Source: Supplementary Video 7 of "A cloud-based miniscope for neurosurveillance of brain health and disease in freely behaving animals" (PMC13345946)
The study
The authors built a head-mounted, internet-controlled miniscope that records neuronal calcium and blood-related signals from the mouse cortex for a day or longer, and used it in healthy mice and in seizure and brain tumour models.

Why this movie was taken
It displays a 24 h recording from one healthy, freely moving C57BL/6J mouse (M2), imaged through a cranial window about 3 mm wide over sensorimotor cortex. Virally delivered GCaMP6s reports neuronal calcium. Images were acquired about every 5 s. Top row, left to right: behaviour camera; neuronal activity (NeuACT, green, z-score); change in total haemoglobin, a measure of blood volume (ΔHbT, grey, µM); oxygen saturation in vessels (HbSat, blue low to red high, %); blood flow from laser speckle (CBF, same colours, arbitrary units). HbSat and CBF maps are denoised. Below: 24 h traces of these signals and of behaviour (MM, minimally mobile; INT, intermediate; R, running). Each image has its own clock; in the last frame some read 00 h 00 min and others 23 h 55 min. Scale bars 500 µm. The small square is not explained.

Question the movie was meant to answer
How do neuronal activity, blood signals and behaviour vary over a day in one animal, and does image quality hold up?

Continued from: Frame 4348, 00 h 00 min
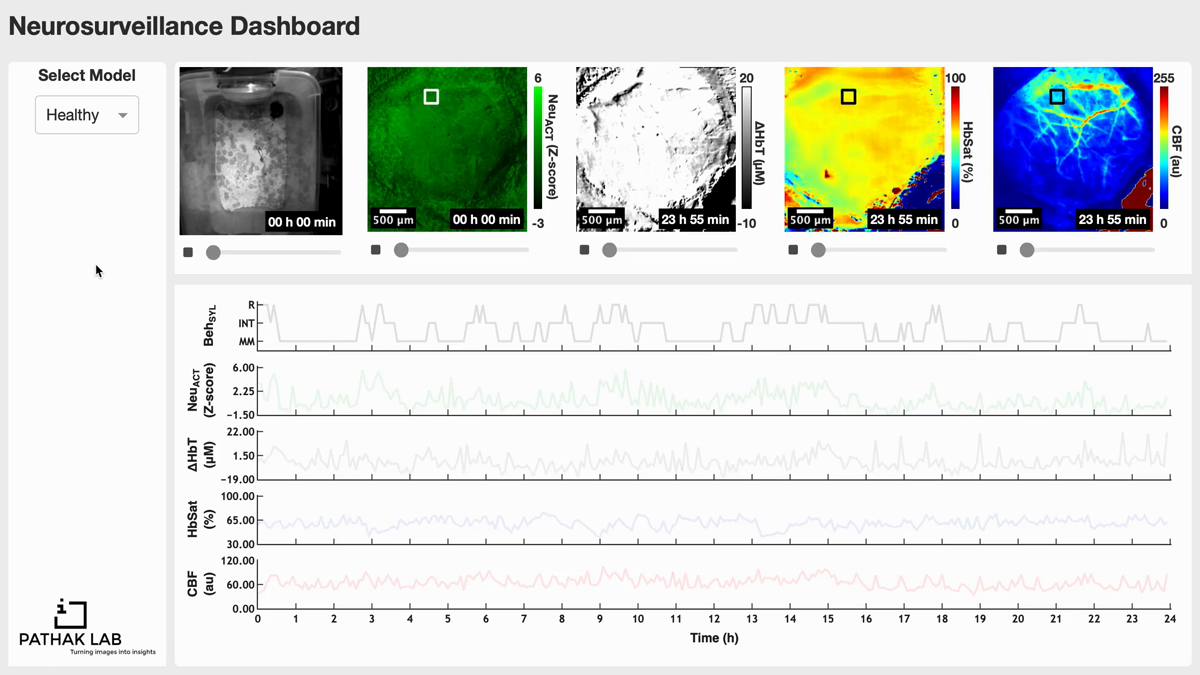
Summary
Active cortical neurons admit calcium and consume oxygen. In healthy cortex, local signals and arousal dilate arterioles, raising flow and blood volume. Here that balance shifted repeatedly with behaviour. Calcium and flow were lowest when the mouse was minimally mobile and highest with running, and both were greatest on average between 8 and 16 h, its most active stretch. Saturation did not follow behaviour: it fell to about 41–47% near 3, 9 and 13 h, but the 9 h fall came before running and before calcium rose, and other runs, as near 5 h 45 min and 14 h 30 min, left it near 65% or above.

Rest generally brought low calcium and slower flow, as at 16 h 20 min and 22 h 20 min. Yet blood volume and flow also surged together at rest with little local firing, as at 8 h 40 min, 11 h 15 min and 11 h 35 min. The tallest surges came later, at 16 h 55 min, 19 h, 22 h 45 min, 23 h 25 min and 23 h 55 min, probably through arousal-, sleep-related or systemic dilation.

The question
The movie answers partly. Neurons followed behaviour: median calcium was about −0.1, 1.2 and 2.7 for minimal mobility, intermediate movement and running, though resting pulses occurred. Flow tracked calcium moderately (correlation about 0.63) and volume tracked flow similarly; saturation tracked none of them. Displayed samples five minutes apart cannot resolve second-scale coupling, and one mouse cannot establish a daily rhythm.

Image quality holds well for flow: fine pial branches are resolved at 0, 9 h 25 min, 16 h 20 min and 23 h 55 min. Blood volume holds less well: embossed vessel edges appear near 3 h and persist, as the image drifts by roughly 10–20 µm over the day in the raw recording (Supplementary Video 6), and the largest surges exceed the display range. Saturation changed abruptly as that shift began, so its absolute values deserve caution.

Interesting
1. Blood surges recur at rest all day, usually without much firing. They could reflect arousals or sleep transitions: arterioles and blood volume swell strongly in sleeping mice (PMC7758068). Raw green reflectance darkens by roughly a tenth at many of them, before and after 16 h, with only a few micrometres of movement, so I am confident they are real filling; less so of the cause. EEG, EMG and pupil recording, with arteriole diameter imaging, would test this.

2. Saturation falls deeply three times, for about 40 min after 13 h 10 min. Extraction alone is doubtful: locomotion normally raises cortical oxygenation in mice (PMC6893036), the 9 h fall precedes the neurons, and raw red reflectance, which extra deoxyhaemoglobin should darken, did not darken. Breathing or spectral calibration may have changed. Confidence in the falls in the trace is high; in their being physiological, low. An implanted oxygen sensor, with respiration and blood pressure, would separate these.

3. Saturation rises as neurons quieten and flow slows at 10 h, 16 h 20 min and 22 h 55 min. Across all 41 clear quiet transitions it rose in 19 and fell in 9, so this is a tendency, not a rule. Consumption may fall further than delivery, or venous blood may drain. Imaging arterioles and veins separately, and silencing neurons locally while measuring tissue oxygen, would distinguish these.

